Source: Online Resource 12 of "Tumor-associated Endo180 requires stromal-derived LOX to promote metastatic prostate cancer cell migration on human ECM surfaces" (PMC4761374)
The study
The authors film human prostate cancer cell lines on different surfaces, including matrices laid down by human stromal cells, and ask how the collagen receptor Endo180 and collagen crosslinking by lysyl oxidase relate to the way the cells move.

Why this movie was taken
It is one of twelve movies comparing three cell lines (PC3, VCaP, DU145) on four surfaces (plastic, rat-tail type I collagen, fibroblast matrix, osteoblast matrix). It shows DU145 cells, from a brain metastasis, with no genetic change stated, on matrix made over 10 days by primary human trabecular bone osteoblasts, which were then removed; the matrix is mineralized. Single panel, greyscale transmitted light, no fluorescent marker. Cells were left to adhere before imaging. The caption gives 2 frames per hour for 24 h, played at 6 frames/s, but this file has only 22 frames, so the true interval or span is unsure. No clock or scale bar is visible in the frames shown.

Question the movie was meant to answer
What shapes do the cells take on this matrix, do they move in groups or singly, and how do they move?

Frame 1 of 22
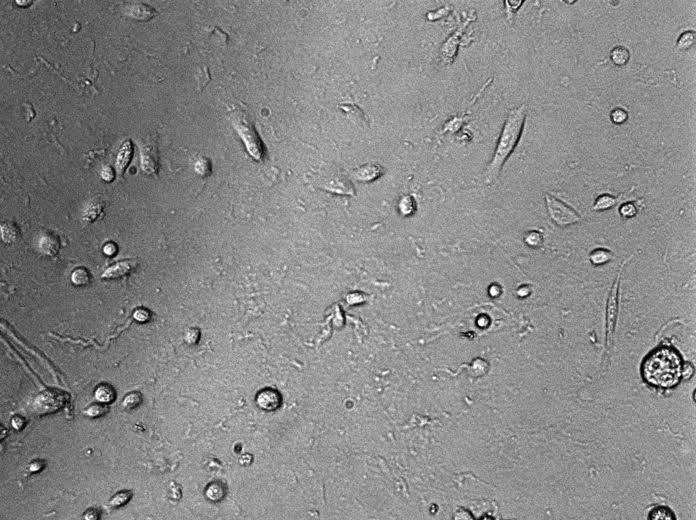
DU145 prostate cancer cells are meeting a bone-like substrate: the mineralized matrix that osteoblasts left behind, which is probably rich in fibrillar type I collagen. In other work, carcinoma cells grip collagen through integrins, push the front forward with actin and pull in the rear with actomyosin. Endo180 binds and internalizes collagen and, in other cells, promotes the contractility that releases rear adhesions. Lysyl oxidase crosslinks collagen, stiffening the fibrils that cells pull on. DU145 cells can also hold together through cadherin junctions and form epithelial islands on plastic. The movie therefore tests whether this matrix favours cohesion or single-cell movement, though with no marker it cannot show Endo180 or crosslinking directly.

At the start the population is sparse, mostly single cells with a few close pairs and no epithelial sheet. Attachment is uneven: many cells are compact and refractile, so weakly spread, rounded for division or dying, while others are spindle-shaped with tapered ends, which suggests polarized adhesion. One small rounded cell sits at the end of a long, kinked strand, which could be a retraction tail or a matrix fibre. The large, vacuolated round cell is possibly a stressed or giant cell. Irregular fibrous patches between cells are probably matrix. One frame cannot reveal who migrates.

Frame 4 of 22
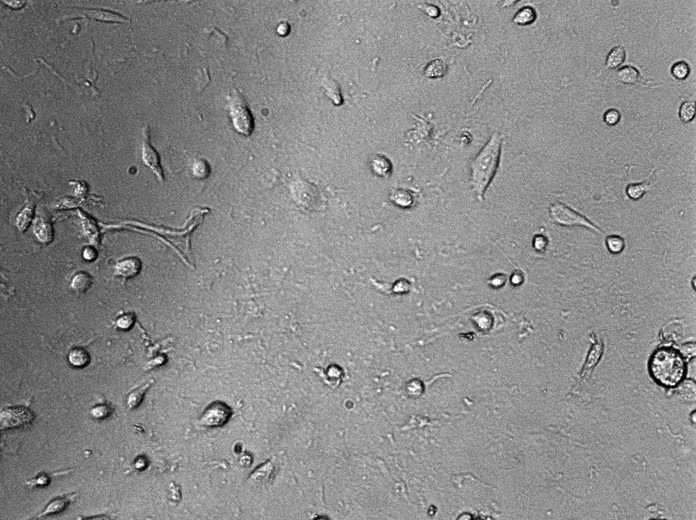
DU145 cells are moving mainly as individuals, cycling between rounded and elongated forms rather than building an epithelial island. Near the middle right, two small rounded cells come together by frame 3 and have begun to part by frame 4, so that contact is brief. A large rounded cell in the lower half shifts and becomes teardrop-shaped, while a long spindle at the right shortens, consistent with front adhesion and actomyosin-driven rear retraction. Other spread cells change shape while staying nearly in place.

The matrix is mobile too. A branched strand bundle swings from one group of cells to another, bends and ends up beside a small cluster, probably because cells tug on loosely anchored fibres, although fluid drift could also carry it. The kinked strand crosses this bundle in frames 2 and 3 but by frame 4 has come away, crumpled, beside a small rounded cell like the one it started with. It therefore seems joined to that cell more than to the bundle, and could be a carried matrix fibre or part of the cell. In the upper right, one round cell is replaced by a close pair: possibly division, or a new arrival.

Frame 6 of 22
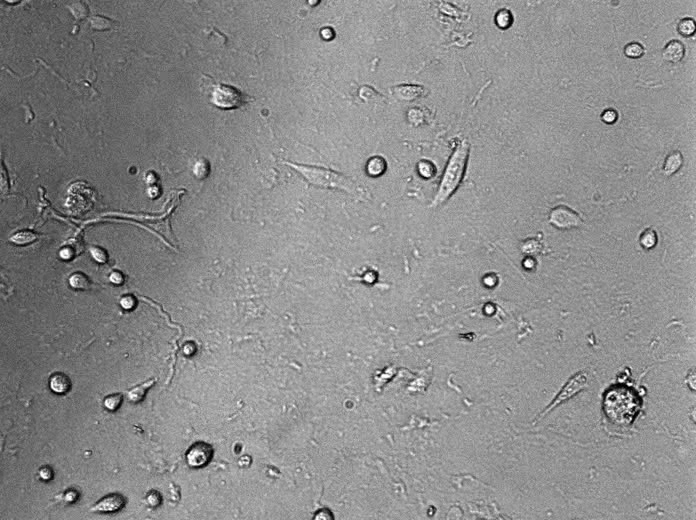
DU145 cells keep rearranging as individuals, with contacts that form and dissolve too quickly to suggest stable junctions. Two rounded cells in the upper middle touch in frame 5 and have separated by frame 6, when one lies beside a large spindle cell that has shifted toward it. Cells clustered at the bundle have largely dispersed, yet the bundle itself still moves: its far fork slides back by more than a cell diameter in frame 5 and partly returns in frame 6, so it remains loosely held.

The lower right spindle lengthens and slides along its axis, narrow end first, consistent with polarized adhesion and rear retraction. Near the centre, a flat, spread cell apparently becomes a spindle.

Below the bundle, a crumpled strand opens into a long, wavy thread while one cell stays at its end. Its waviness suggests slack; it could be a pulled-out fibre or a membrane tether.

The vacuolated giant cell becomes irregular and bubbly, then rounds up again at a new position with small vesicles at its edge. It may be blebbing under stress, but its recovered outline argues against simple lysis.

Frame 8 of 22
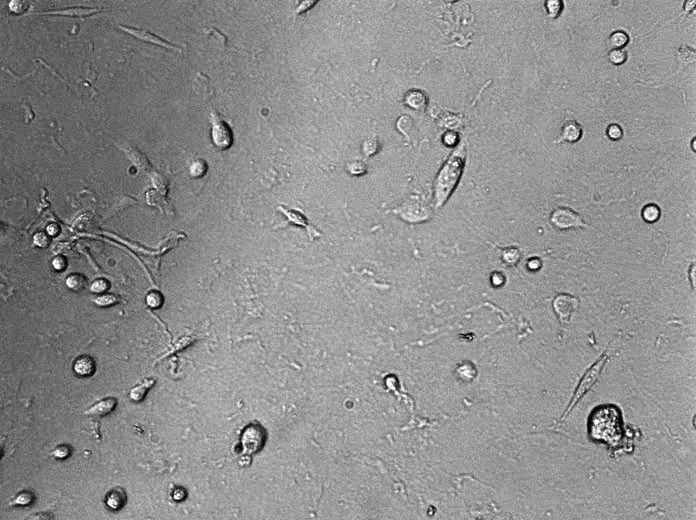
DU145 cells go on repeating a cycle of stretch, contract and re-extend, still singly. In the upper left, one compact cell lengthens into a spindle by frame 7, then gathers its body at the lower end by frame 8, leaving a short tail behind: advance with incomplete rear retraction, probably driven by actomyosin. The lower right spindle draws in its tapered end as it shifts blunt end first, then extends that end again, so the narrow-end-first direction I noted earlier is not a fixed polarity. Not every cell takes part: one refractile cell in the upper right has stayed round and within about one cell width since the start, so it is probably weakly adherent or quiescent.

The bundle now pivots. Its near tip stays put while its far fork lifts and then drops by two to three small-cell diameters, bringing a drooping branch to the rounded cell at the wavy thread by frame 8. A spindle, probably that cell's rounded neighbour, lies across the thread. Cells and fibres thus stay linked, and cells may be pulling them, though drift could swing a bundle held at one end.

The giant cell shifts without spreading, and its vesicles go from top to bottom, suggesting rolling on weak adhesions or renewed blebbing. Its outline is irregular again, so damage remains possible.

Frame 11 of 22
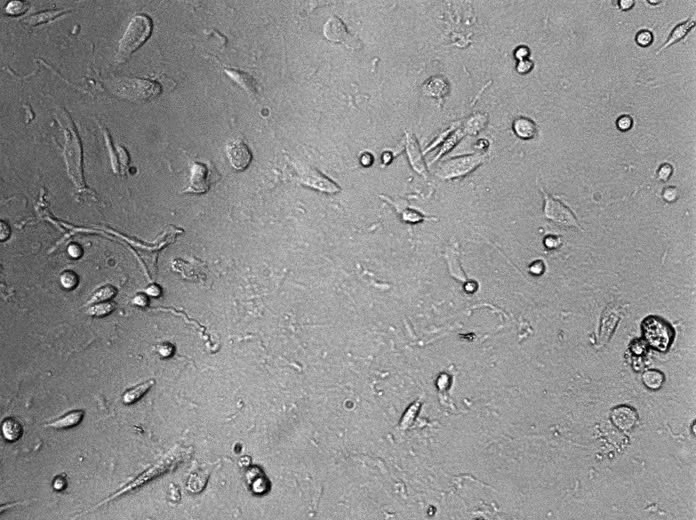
DU145 cells complete a shape cycle faster than the frame interval resolves well, some now gather, and one probably divides. In the upper right, a large refractile round cell in frames 9 and 10 becomes two smaller lobes joined at a narrow waist in frame 11, the shape expected of cytokinesis, although two touching cells could look similar.

The lower right spindle collapses in frame 9 into a compact cell with short spikes, probably retraction fibres, stretches again along almost the same axis in frame 10, then shortens as it moves upward. Such reversals fit repeated actomyosin contraction followed by renewed adhesion.

In the upper middle, the large spindle appears to become a bright round cell in frame 9, possibly entering mitosis; by frame 11 several spindles lie side by side there. Division and arriving neighbours could both contribute, and this is the closest thing yet to a group, though a loose one. Upper left cells are also flatter and longer, so adhesion there has probably strengthened.

The wavy thread swings with its far end free by frame 11 and its near end still at a small rounded cell, so it is not a tether stretched between two cells. The giant cell distorts, then moves off, leaving a patch of vesicles behind: shedding or fragmentation now looks likelier than simple blebbing.

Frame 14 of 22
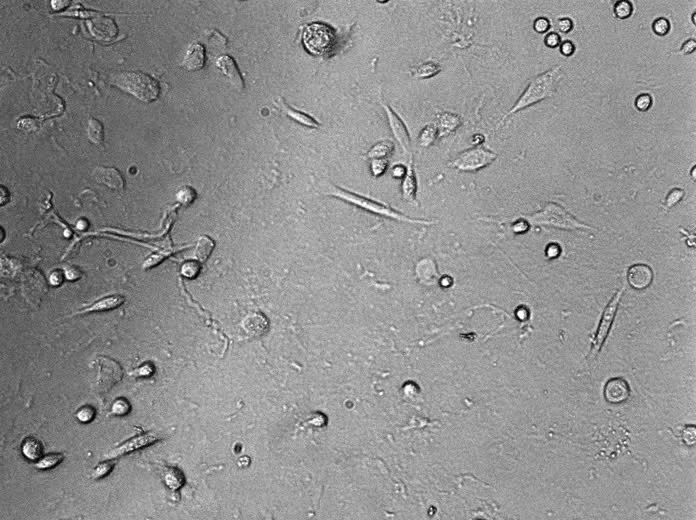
DU145 cells remain individually motile: the loose upper-middle group I noted disperses by frame 12, and its cells then meet in different combinations, so it was a passing encounter rather than a stable, junction-bound cluster. Nearby, a spindle apparently shortens and broadens, then becomes long and thin by frame 14, which fits repeated contraction and re-extension. One contact lasts longer: at the lower right, a spindle keeps its tip against a rounded cell from frame 12 to 14 while it lengthens and shortens, possibly by adhesion. In the upper right, a tight refractile pair in frame 13 lies in a group of four by frame 14. In the lower left, two neighbouring spindles both round up by frame 14, either losing grip or preparing to divide.

The bundle's near tip stays put while its far fork and free branch rise, and a rounded cell sits on the branch in frame 14, probably pulling it. A flat cell briefly joins the wavy thread's far end in frame 13 and then lets go, so cells grip these fibres reversibly.

The giant cell leaves the field with a vesicle cluster still attached, so shedding was at most partial. A second large vacuolated cell enters along the top, so such cells are not unique.

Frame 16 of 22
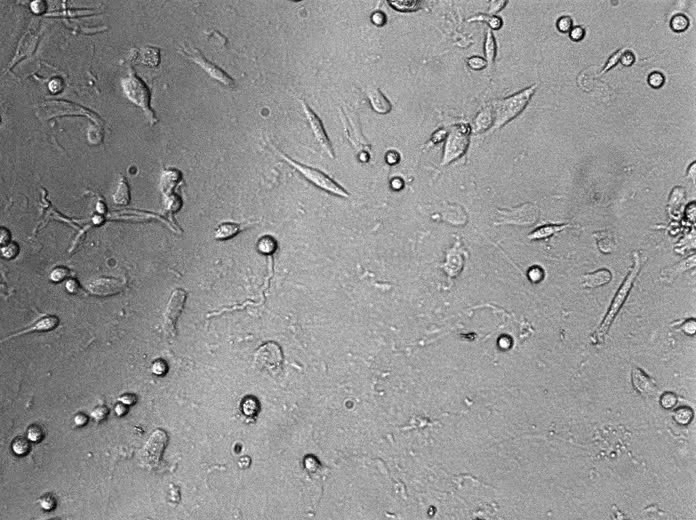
DU145 cells now appear to divide where they lie. In the lower left, each of the two cells that had rounded up is replaced in frame 15 by a tight pair of smaller cells in the same place, and the four lie in a row by frame 16. Two cytokineses explain this better than four arrivals, and they would make a small group of sisters rather than cells that gathered.

Others still travel singly, and even the longer contact I noted at the lower right breaks: the spindle lengthens alone in frame 16. In the upper middle, a long spindle slides along its axis, stretched thin in frame 15, then shorter and thicker in frame 16, consistent with protrusion followed by actomyosin contraction. A few neighbouring spindles lie nearly parallel to it, possibly guided by aligned matrix fibrils too fine to see. Some cells line up in the upper right, but cohesion is unproven.

The wavy thread leaves the bundle with a rounded cell that moves off to the right. A rounded cell has been at its near end since the start, so the thread is probably that cell's own load, either a carried fibre or a cell-attached process, rather than one newly pulled loose.

A bubbly mass at the right edge is probably the giant cell partly returning.

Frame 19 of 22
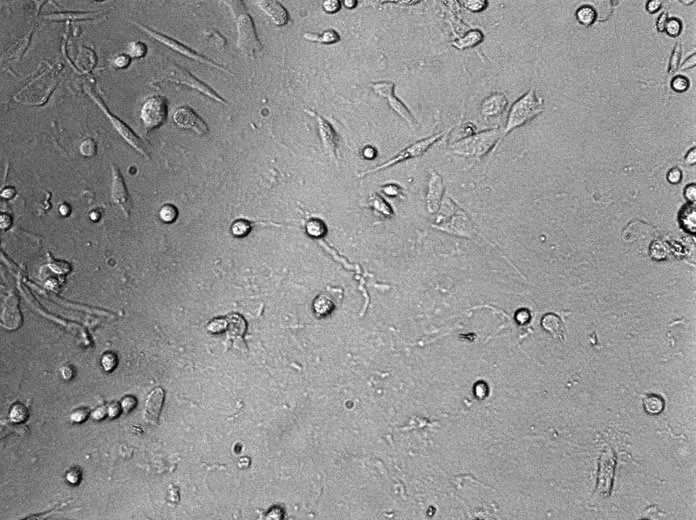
DU145 cells keep moving mostly as individuals, but some contacts now outlast the brief encounters seen earlier. In the upper right, three or four spread and spindle cells stay together throughout, lengthening into an open chain with distinct outlines. In the lower left, the four small cells from the two probable divisions pair differently in each frame and form a bead-like row by frame 19, so this group is probably held together by recent kinship, with junctions or shared fibres possibly helping. None becomes an epithelial island.

The matrix bundle yields abruptly. In frame 18 it still spans its old place, with cells at its branches and a new branch running down from its near tip to two cells. By frame 19 the bundle lies toward the lower left as a looser set of strands, leaving a small kinked remnant where the tip had been. The anchor there probably broke or peeled, perhaps under cell traction, although drift could have helped.

The wavy thread follows its rounded cell, then flips to the far side and kinks, so its trailing end is free. A neighbour rounds, elongates and rounds again, keeping a thin process that now reaches this cell. More near-parallel spindles gather in the upper left, perhaps guided by fibrils.

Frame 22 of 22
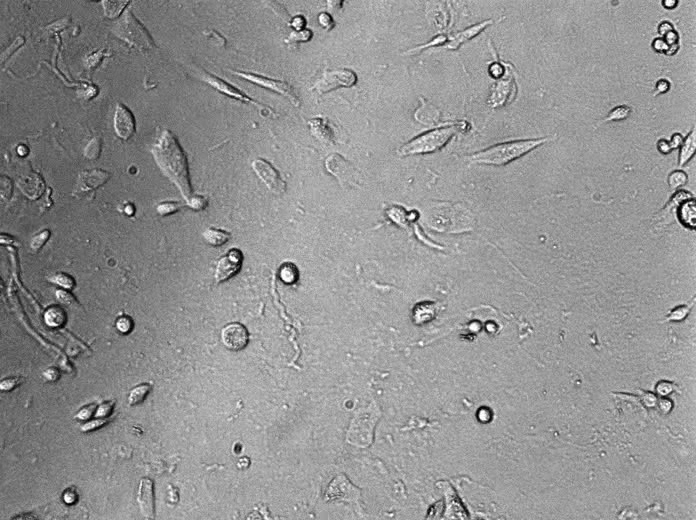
DU145 cells end the movie much as they began, mostly moving singly, with round, spindle and flat shapes side by side. In the upper left, a large rounded cell apparently grows a pointed process by frame 20, then becomes club-shaped and touches small neighbours by frame 22, consistent with directed protrusion and new adhesion. Thin, flat cells also appear at the lower edge, so some cells grip well. The upper right chain, which I had thought longer-lasting, separates into individual spindles. In the lower left, three of the four sister-like cells stay side by side and elongate, while the fourth lies apart, so even this group loosens.

Division is seen again: at the lower right, one large round cell is replaced in place by two equal round cells in frame 21, probably daughters. A spindle reaches them, and by frame 22 a small cluster forms.

The wavy thread moves with its rounded cell throughout, while another cell crosses it in frame 20 and leaves, again showing reversible contact. The freed bundle keeps shifting with cells on its strands. Spindles that stretch and shift suggest mesenchymal-like movement, but they remain a minority. The many compact cells could be amoeboid, weakly attached or carried, and Endo180 and crosslinking remain untested here.

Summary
DU145 cells migrate over an osteoblast-derived mineralized matrix by repeatedly gripping, stretching, contracting and letting go, and a few divide. In other cells, integrins and actin extend the front and actomyosin retracts the rear; here only the shape changes are visible. The stated 30 minutes per frame would make this file 10.5 h long; if it covers the stated 24 h, each frame is a little over an hour, so frame numbers are safer than times.

At frame 1, cells are sparse, mostly compact, with a few spindles. By frame 6, cells have repositioned and brief contacts have come and gone. By frame 11, several spindles lie together in the upper middle, but that group disperses by frame 12. Probable divisions occur in the upper right at frame 11, twice in the lower left at frame 15, and at the lower right at frame 21. Loose fibres move with the cells: a wavy thread stays with a rounded cell, and a branched bundle pivots about one tip until it comes free at frame 19. By frame 22, spindle, flat and round cells coexist without an epithelial sheet.

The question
The movie answers partly. Shape is clear: DU145 cells are mixed. Clearly elongated cells are a minority, roughly 10 to 30% of outlines in any frame, beside flat cells and many compact ones, and individuals switch between forms (frames 9–11 and 14–16). Grouping is fairly clear: most cells move singly, and pairs, chains and clusters usually separate (frames 5–6, 11–12, 19–22). The main exception, a lower-left row, appears to come from two divisions, and three of its four cells stay together to the end. In the study's movie of DU145 cells on plastic, by contrast, many cells sit in flat, cohesive islands, while on fibroblast matrix they are also largely separate. This fits an effect of the surface, but one movie of each cannot prove it.

Mode is less certain. Spindles elongating, contracting and shifting suggest mesenchymal-like migration, but rounded cells may be amoeboid, weakly attached or drifting; one in the upper right stays round and hardly moves for over ten frames. The frame interval makes tracking ambiguous, and Endo180 and lysyl oxidase cannot be judged.

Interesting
Cells and matrix fibres move together. A rounded cell lies at the thread's near end from the start and carries it far from the bundle (frames 16–22). The bundle, held at one tip while its fork swung, leaves a small remnant there when it goes, so an anchor probably broke. Tumour cells may detach and carry matrix; I am moderately confident of linkage, less of pulling, since drift or a cell-derived process is possible. Label collagen and membrane, and inhibit myosin or block Endo180.

Neighbouring spindles share an orientation locally, in the upper left and upper middle at frames 16 and 22, while those farther right point differently. Patches of aligned fibrils may guide them; confidence is low to moderate. Image collagen by second-harmonic generation, compare fibril and cell angles, and repeat on matrix made with lysyl oxidase inhibited.

The vacuolated giant cell leaves a granular patch where it had been, fading but still visible at frame 22. It could be shed vesicles from a dying or polyploid cell; that something was left is fairly sure, its nature is not. Use DNA, annexin V and viability dyes, and see whether neighbours engulf the material.

